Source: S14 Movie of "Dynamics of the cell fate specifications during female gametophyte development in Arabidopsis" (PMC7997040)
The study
The authors culture isolated Arabidopsis thaliana ovules in vitro and film the living female gametophyte (egg cell, central cell, two synergid cells, three antipodal cells) with fluorescent markers, and sequence RNA from isolated cells, to study when and how cell fates are set.

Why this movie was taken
It follows several cell-type markers at once in an ovule of the myb98 mutant, which lacks a transcription factor needed for synergid differentiation. Cyan: EC1.1pro::SP-mTurquoise2-CTPP, an egg cell marker with a vacuolar sorting signal. Magenta: MYB98pro::mRuby3-LTI6b, a synergid marker at the plasma membrane. Green: DD1pro::ermTFP1, an antipodal cell marker in the endoplasmic reticulum. Upper and lower panels are different z planes (labelled z: 0 and z: -3) of the same ovule. The printed clock is hr:min from the start of observation, 00:00 to 16:00. The caption gives 10-minute intervals, though the number of distinct frames would fit about 5 minutes. Scale bar 20 µm.

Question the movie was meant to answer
In a myb98 ovule, which cells show each marker, and does this change over time?

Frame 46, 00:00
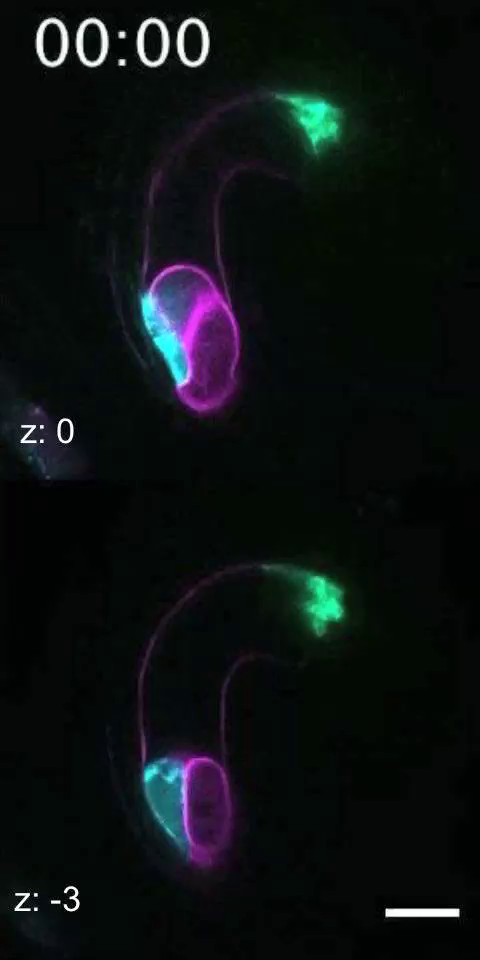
The embryo sac lies curved inside the ovule, its egg apparatus at the micropylar end and its antipodal cells at the chalazal end, with the large central cell between. Normally, nuclei in a shared cytoplasm are walled off at cellularization, and position helps decide which become egg cell, synergids or antipodals. Synergids attract the pollen tube; in wild type, MYB98 switches on their secretory and attractant genes. This mutant lacks functional MYB98, but its promoter still reports where the synergid programme was started. The test is whether such cells keep that identity or drift toward egg fate. In the study's wild-type ovule with the same markers, the synergid stays without clear EC1.1 signal.

The embryo sac is already cellularized. The antipodals express DD1 in a compact chalazal cluster. One micropylar cell has strong MYB98 reporter around its membrane and no clear egg marker, as expected of a synergid. The flanking cell has strong EC1.1 signal, in bright patches and a dimmer lumen, probably secretory compartments and vacuole. In the z: 0 plane a domed cell combines a MYB98-labelled boundary with faint internal EC1.1 signal, so it may have mixed identity, although membrane from a neighbour or out-of-focus light could contribute. Which EC1.1-positive cell is the true egg is not yet certain. A faint line also edges the central cell. It is probably wall or cuticle autofluorescence rather than MYB98 reporter, because similar lines appear in companion ovules whose MYB98 reporter is nuclear, not membrane-bound.

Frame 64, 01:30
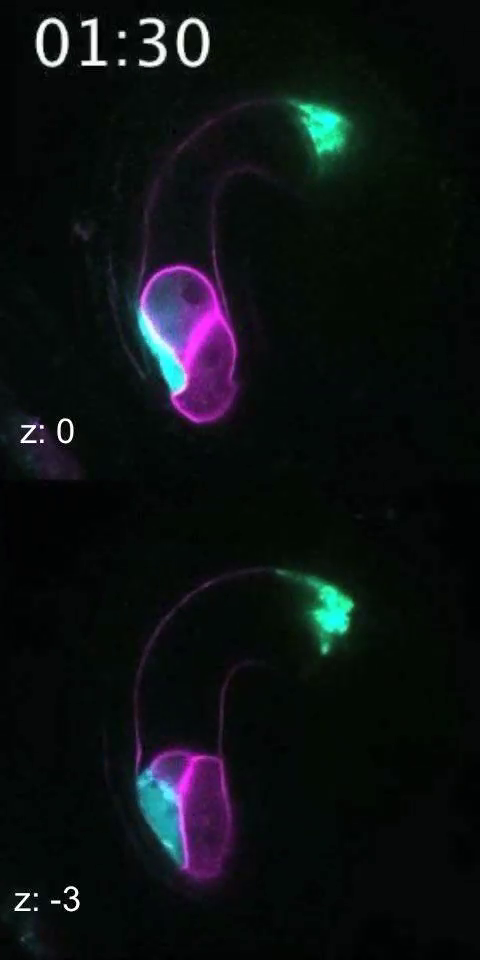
The micropylar cells keep distinct marker patterns, and the domed cell now looks more clearly like a second cell that has started the synergid programme. Its MYB98-labelled membrane stays continuous and looks somewhat stronger. A MYB98-lined cap also emerges gradually in the z: -3 plane, above the EC1.1-bright cell. The domed cell may be swelling into that plane, but a slow focus shift could do the same, since the EC1.1 cell also thins at z: 0.

The EC1.1-bright flanking cell is therefore the likeliest egg, with two MYB98-positive cells beside it. The domed cell still holds weak, diffuse EC1.1 signal without a clear rise, so drift toward egg fate is not yet shown. By 01:30 a round region excluding both markers appears near its chalazal end, perhaps the nucleus or an unlabelled vacuole coming into the plane. DD1 stays confined to the antipodals, so identity at the chalazal end is stable.

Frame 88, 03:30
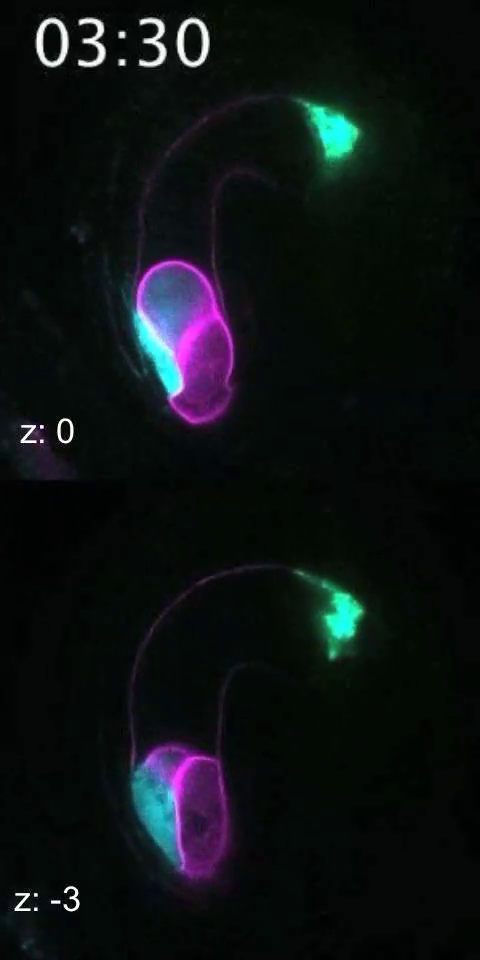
The domed cell now looks more clearly mixed in identity. Its interior gains EC1.1 reporter gradually and fills more evenly by 03:30, while MYB98 reporter still rings its membrane. The cell has probably begun some egg-type transcription without losing the synergid mark. Because the EC1.1 protein is sorted to the vacuole, the diffuse filling probably reflects delivery into a large vacuole. The rise is modest, however, and a focus change or spillover from the bright EC1.1 neighbour could contribute. Persistent MYB98 signal does not prove continuing transcription either, since membrane reporter made earlier can linger.

The unlabelled round region in the domed cell is gone from this plane by 01:50, so it was mobile or moved out of focus. A similar dark area appears later in the other MYB98-positive cell at z: -3. That cell shows no obvious EC1.1 signal, so the two synergid-like cells are diverging. DD1 remains confined to the antipodals.

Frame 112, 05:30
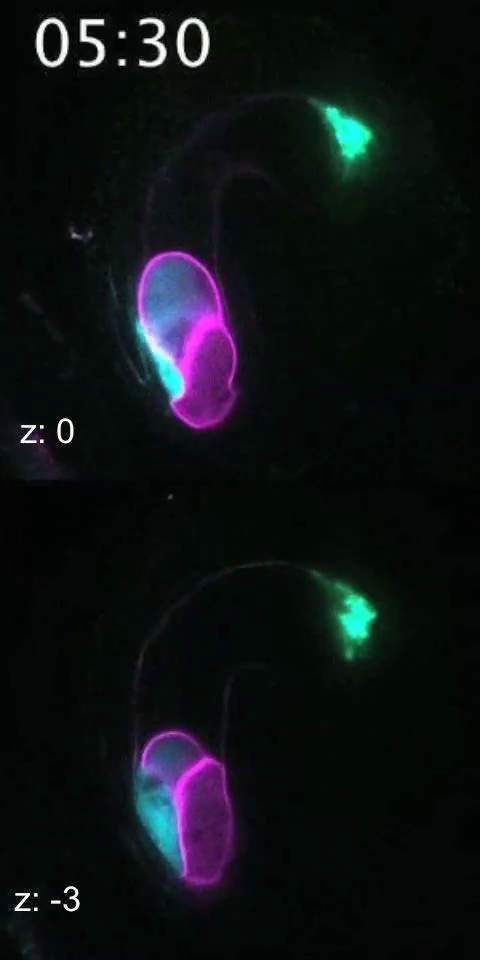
The domed cell keeps enlarging toward the central cell while holding both markers. Its MYB98-labelled dome advances chalazally in both planes, and at z: 0 the whole egg apparatus has lengthened from about 41 to 49 µm since the start, which favours real growth, probably by vacuole expansion. At z: -3 the former cap becomes a wider compartment with EC1.1 signal inside, although a slow focus shift toward the domed cell probably adds to that. EC1.1 brightness levels off from about 04:00 while the filled area grows, so reporter is probably still being supplied to an expanding vacuole. The reporter fills the chalazal part and leaves the micropylar part dimmer, suggesting a chalazal vacuole with cytoplasm below. That is synergid-like polarity, so the cell may be mixed in expression without having reorganised as an egg.

The EC1.1-bright cell develops a round unlabelled area near its chalazal end, sharpest at 05:00-05:10 and about 6-7 µm across. Size and place fit an egg nucleus, though a shifting cytoplasmic pocket is possible. The other synergid-like cell keeps its dark area near mid-cell until about 04:40, shows it briefly again at 05:00, and still has no clear EC1.1.

The faint line along the central cell weakens while the MYB98-labelled membranes stay strong, as expected if the line is bleaching autofluorescence. DD1 remains antipodal.

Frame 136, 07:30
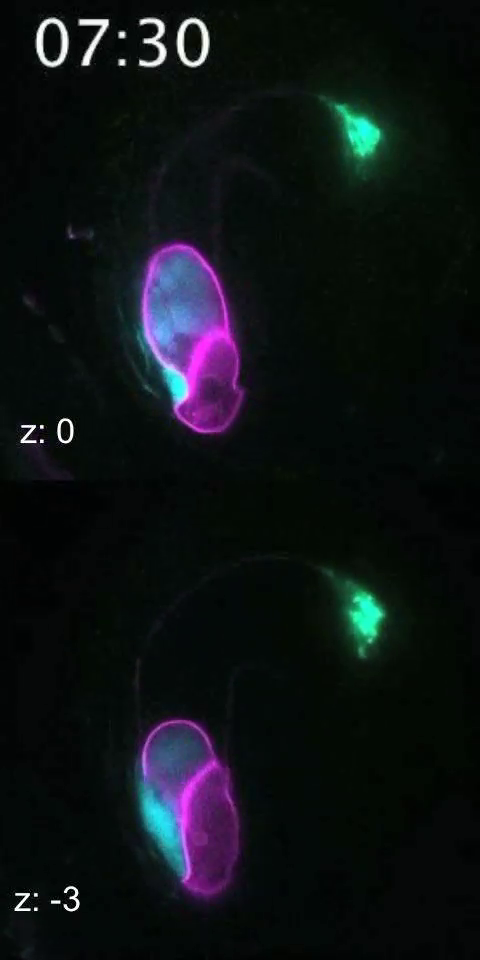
The domed cell keeps elongating toward the central cell, and its EC1.1-filled area grows while its MYB98-labelled membrane stays intact, so the case for mixed egg and synergid expression is stronger. EC1.1 brightness stays nearly level, so the cell adds reporter about as fast as its vacuole expands. By 06:30 EC1.1 signal reaches well into the micropylar part. From 06:50 it breaks into rounded lobes separated by dimmer bands, probably vacuoles divided by shifting cytoplasm. A dim micropylar pocket is back by 07:30, so the synergid-like polarity I inferred earlier is less stable than I suggested.

The other synergid-like cell stays without clear EC1.1, but its interior is active. A round body that excludes MYB98 reporter lies at the chalazal end at 06:20, reaches mid-cell by 06:50 and settles near the micropyle from 07:10 to 07:30. The stepwise path suggests one body carried through the cell, and its size fits a nucleus, though a mobile vacuole is possible.

The likely egg shows less area at z: 0 but stays bright at z: -3; focus is probably shifting away from it, and its swelling neighbour may also displace it. Its round unlabelled area shrinks from view by 05:50, but a dim spot recurs at the same chalazal end at 06:20-06:40, which still fits a nucleus moving in and out of the plane. DD1 remains antipodal.

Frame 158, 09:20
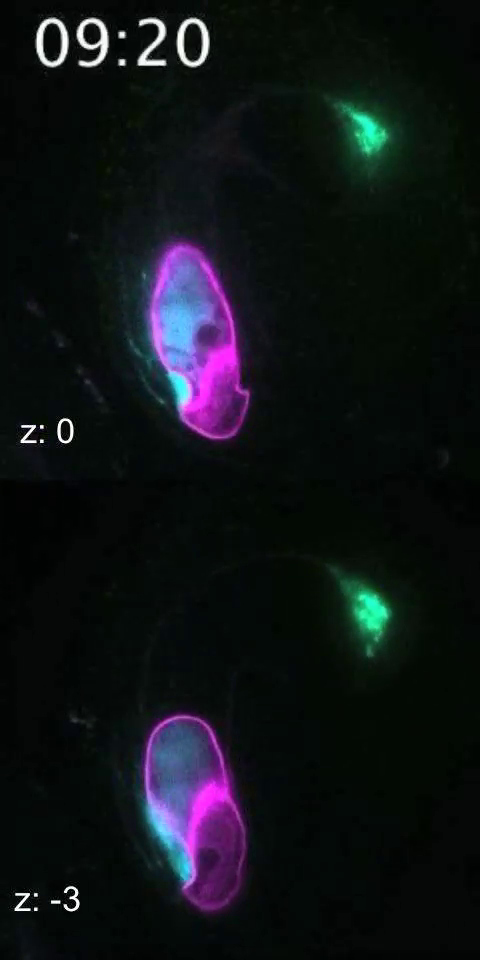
The domed cell keeps its EC1.1 reporter and brightens slightly, most in its middle by 09:00-09:20, while the MYB98-labelled membrane persists, so mixed expression now looks sustained. Its advance toward the central cell has nearly stalled. It occupies more of z: -3, but that plane now resembles the z: 0 view of about four hours earlier, so much of this gain is probably focus shifting toward the domed cell.

A sharp round body that excludes both reporters appears by the egg-side wall at 07:40. It lies toward the micropyle at 08:10 and on the opposite flank at 08:20, a shift of about 8 µm in ten minutes, then keeps to that flank beside the synergid-like neighbour through 09:20. The intermediate position and steady width of about 6-7 µm favour one nucleus, carried in cytoplasm around or between the EC1.1-filled vacuoles. Labelled synergid nuclei in a companion myb98 ovule are of similar size. An unlabelled vacuole, or two bodies crossing the plane, remains possible.

The other synergid-like cell still lacks clear EC1.1; its own dark body stays near the micropyle to about 08:10 and is back in mid-cell by 09:00. The likely egg thins and dims at z: -3, probably by leaving focus rather than losing identity. DD1 remains antipodal.

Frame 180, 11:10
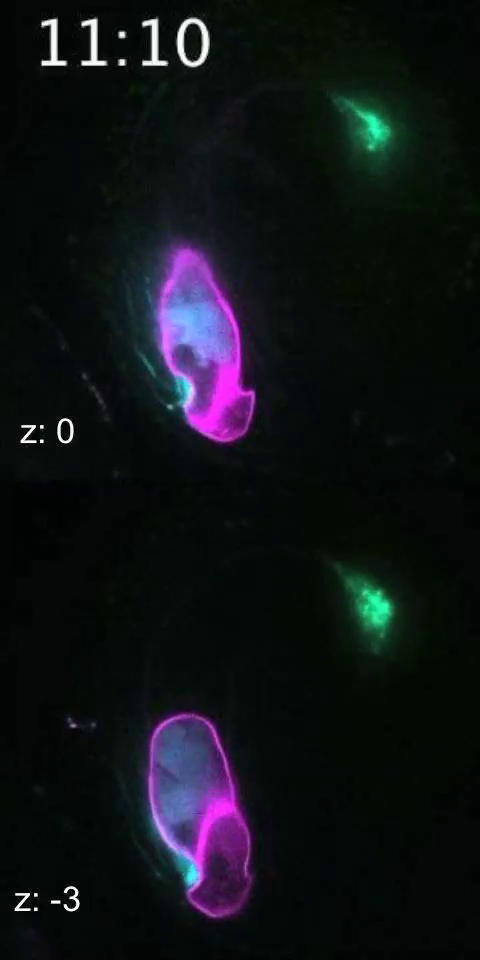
The domed cell has stopped advancing but is reorganising inside. At z: 0 EC1.1-filled compartments give way in its micropylar part, which stays dim from 10:30 to 11:10 and runs down past the egg toward the micropyle, while the middle stays bright and MYB98-labelled membrane still surrounds the cell. This probably reflects vacuole rearrangement, with cytoplasm gathering at the micropylar end, plus some focus shift, rather than loss of egg-type expression. Mixed expression therefore persists alongside a partly synergid-like layout.

The round body excluding EC1.1 keeps its size but shifts repeatedly across the cell, from the neighbour's side at 09:30 to the egg-side flank at 10:20, back at 10:40 and to the egg side again by 11:10. At 10:30 and 11:00 it lies near the border between EC1.1-filled vacuole and dim cytoplasm, which favours a nucleus carried by cytoplasmic movement, though without a nuclear marker a vacuole remains possible.

The other synergid-like cell still lacks clear EC1.1; small MYB98-lined rings, near its micropylar end at 10:10-10:20, are probably transient vacuoles or internalised membrane. The likely egg shrinks further at z: -3, keeping a bright micropylar patch, as the plane slides toward the domed cell. DD1 remains antipodal.

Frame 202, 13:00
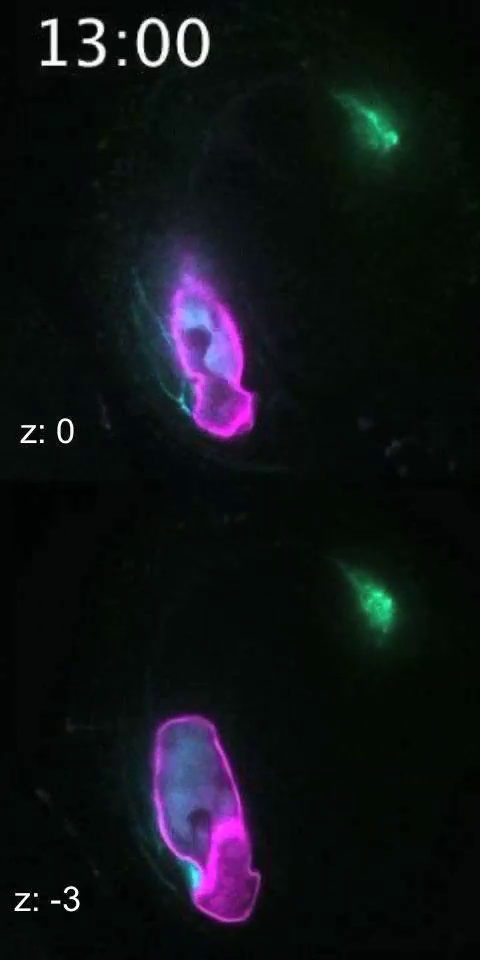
The domed cell keeps both EC1.1 reporter and MYB98-labelled membrane while its vacuole continues to be remodelled. EC1.1 forms separate lobes around the body that excludes it at 12:00, looks nearly continuous at 12:20, then is indented again by 13:00, when a dim strand links the body to the micropylar cytoplasm. That suggests one deformable vacuole, or several connected ones, crossed by moving cytoplasm. At 12:00 and 13:00 the dark body lies at matching positions in both planes, favouring a single body deep enough to span them. A nucleus held in a cytoplasmic strand is the likeliest reading, but still unproven.

The cell's tip blurs and its section narrows at z: 0 but barely changes at z: -3, so it is probably shifting relative to the focal plane, not shrinking. At z: 0 its dim micropylar cytoplasm now widens through a neck into the micropylar compartment. From 12:20 no MYB98-labelled membrane crosses that neck, so the compartment there is probably the domed cell's own micropylar end, with the synergid-like neighbour squeezed to a corner of this section.

That neighbour remains a separate, membrane-bounded cell at z: -3 and still lacks clear EC1.1; its dark area vanishes after 12:00. The likely egg remains only as a small patch. DD1 stays antipodal.

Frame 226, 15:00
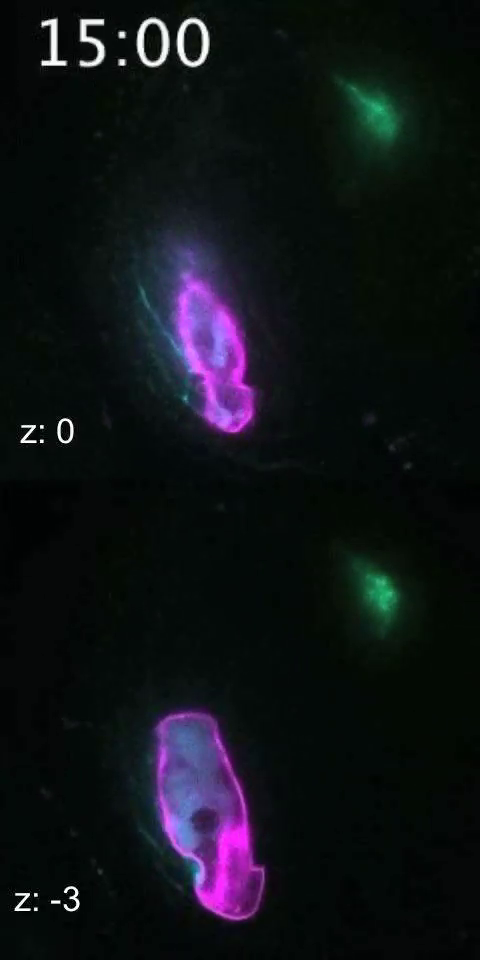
The domed cell keeps both identities' markers while its interior streams, with EC1.1-filled vacuole occupying most of it and MYB98-labelled membrane intact around it. At z: -3 the round body lies toward the egg-side flank at 13:20 and 14:00, rises to the middle of the cell at 14:10, reaches the synergid-like neighbour's side at 14:20 and drops back toward the micropyle by 15:00. Dim strands, probably cytoplasm, cross the vacuole or run beside the body. This fits a nucleus moved by streaming and held at neither an egg-like nor a synergid-like position; it still lacks a nuclear marker.

The MYB98-lined micropylar compartment at z: 0 now contains EC1.1 patches, seen from 13:40 and again at 15:00, and at 14:10-14:20 an EC1.1 streak extends from it toward the neck. Because that neck had opened into the domed cell without a membrane across it, these are most likely small vacuoles in the domed cell's own micropylar end. The synergid-like neighbour, still a separate cell at z: -3, shows no clear EC1.1, so only one of the two cells is visibly mixed. DD1 remains antipodal but is dimming.

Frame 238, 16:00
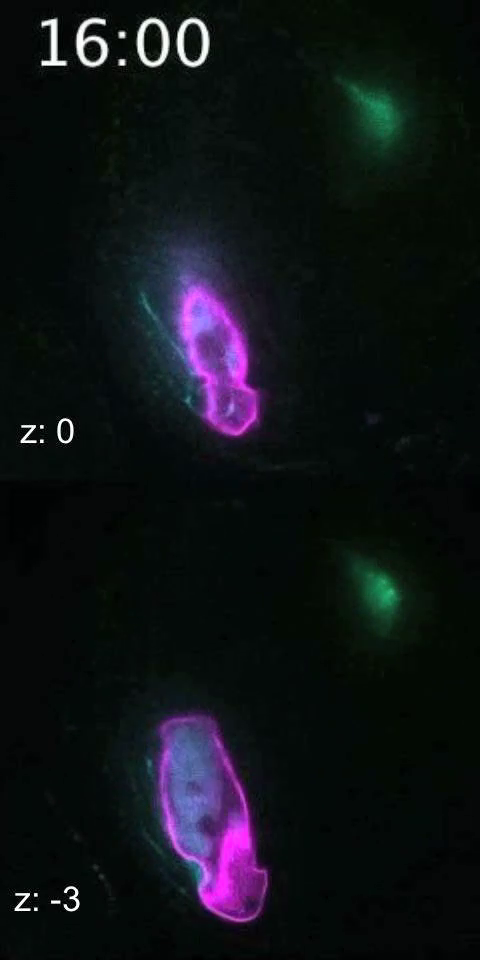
The domed cell ends the recording with both markers: EC1.1 reporter fills most of its vacuolar space inside an intact MYB98-labelled membrane, so its mixed expression has lasted for hours. Streaming still carries the body that excludes EC1.1. At z: -3 it trails a dim strand at 15:10, moves toward the egg-side flank by 15:20, rises to mid-cell by 15:30, then returns toward the synergid-like neighbour by 15:50. By 16:00 it is small and faint there while a dim area occupies mid-cell at z: 0, so it has probably moved in depth; a nucleus in cytoplasmic strands still fits best.

EC1.1 in the micropylar compartment brightens at 15:20, then shrinks to a small ring and thin streak, and at 15:10 a strand with EC1.1 winds down through the neck into it. Such exchange fits mobile vacuoles in the domed cell's micropylar end rather than a steady rise in a second cell. The synergid-like neighbour still lacks clear EC1.1 at z: -3. DD1 stays antipodal throughout, at roughly half its earlier brightness by now, probably from bleaching and focus, so the mixing seen here is confined to the egg apparatus.

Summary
After cellularization, position and regulators such as MYB98 normally fix which micropylar cells become egg and synergids. At 00:00 in this myb98 ovule, the antipodals express DD1, two micropylar cells carry MYB98 reporter on their membranes, and a flanking cell, the likely egg, is bright for EC1.1. The domed MYB98-positive cell already contains weak EC1.1 signal. It brightens mainly between 01:00 and 04:00, then holds nearly level while its EC1.1-filled area grows as it swells toward the central cell to about 08:00, and it keeps both markers to 16:00. Synergid-programme expression and egg-type expression can therefore coexist in one cell. Because EC1.1 reporter is sorted to the vacuole, the filling probably also reflects vacuole growth.

From 07:40, streaming carries a round body of about 6-7 µm, probably the nucleus, through or around these vacuoles. The likely egg thins to a remnant by 13:00, mainly because focus slides toward the domed cell: from about 08:00 the z: -3 plane looks like the z: 0 plane of four to five hours earlier. DD1 stays antipodal but is dimmer and more diffuse late, perhaps from bleaching or focus.

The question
The movie answers largely. DD1 marks only the antipodals throughout. MYB98 reporter marks two synergid-like cells throughout; the faint fading line along the central cell is probably autofluorescence. EC1.1 marks the likely egg strongly and also the domed synergid-like cell, where it rises early and persists at 13:00 and 16:00. The domed cell is thus positive for both markers, which supports partial egg-type expression when MYB98 is missing; in the study's wild-type ovule with the same markers, the synergid stays without clear EC1.1. It does not show complete conversion to an egg, and the onset precedes filming. The late EC1.1 patches in the micropylar compartment most likely belong to the domed cell, which opens into that compartment at 12:20-13:10, so the second synergid-like cell shows no egg marker here. One ovule and two drifting planes limit the conclusion.

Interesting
1. The two synergid-like cells differ. Only the domed cell gains EC1.1, although both presumably lack MYB98 and both touch the likely egg, so contact alone does not explain it; slight differences in timing or nuclear position might. I am fairly confident of the difference over these 16 hours. Full z-stacks of many myb98 and wild-type ovules, with lineage tracking and egg ablation, would test the cause.

2. Egg-type expression does not bring stable egg polarity. The body that excludes EC1.1 keeps moving (08:20, 10:20, 14:10, 15:30), up to about 8 µm in ten minutes, whereas labelled synergid nuclei in a companion myb98 ovule stay near mid-cell. Nuclear positioning may be regulated separately or have failed. Confidence is high for movement and moderate for its being a nucleus. A nuclear marker with actin and tonoplast labels, plus actin inhibitors, would test it.

3. EC1.1 brightness in the domed cell levels off after 04:00 while the filled area grows by more than half by 08:00. Steady concentration in a growing vacuole implies continued supply of reporter, not just carry-over from before filming. Confidence is moderate, since focus shift exaggerates the area. Volume measurements from full stacks with a short-lived EC1.1 reporter would test it.

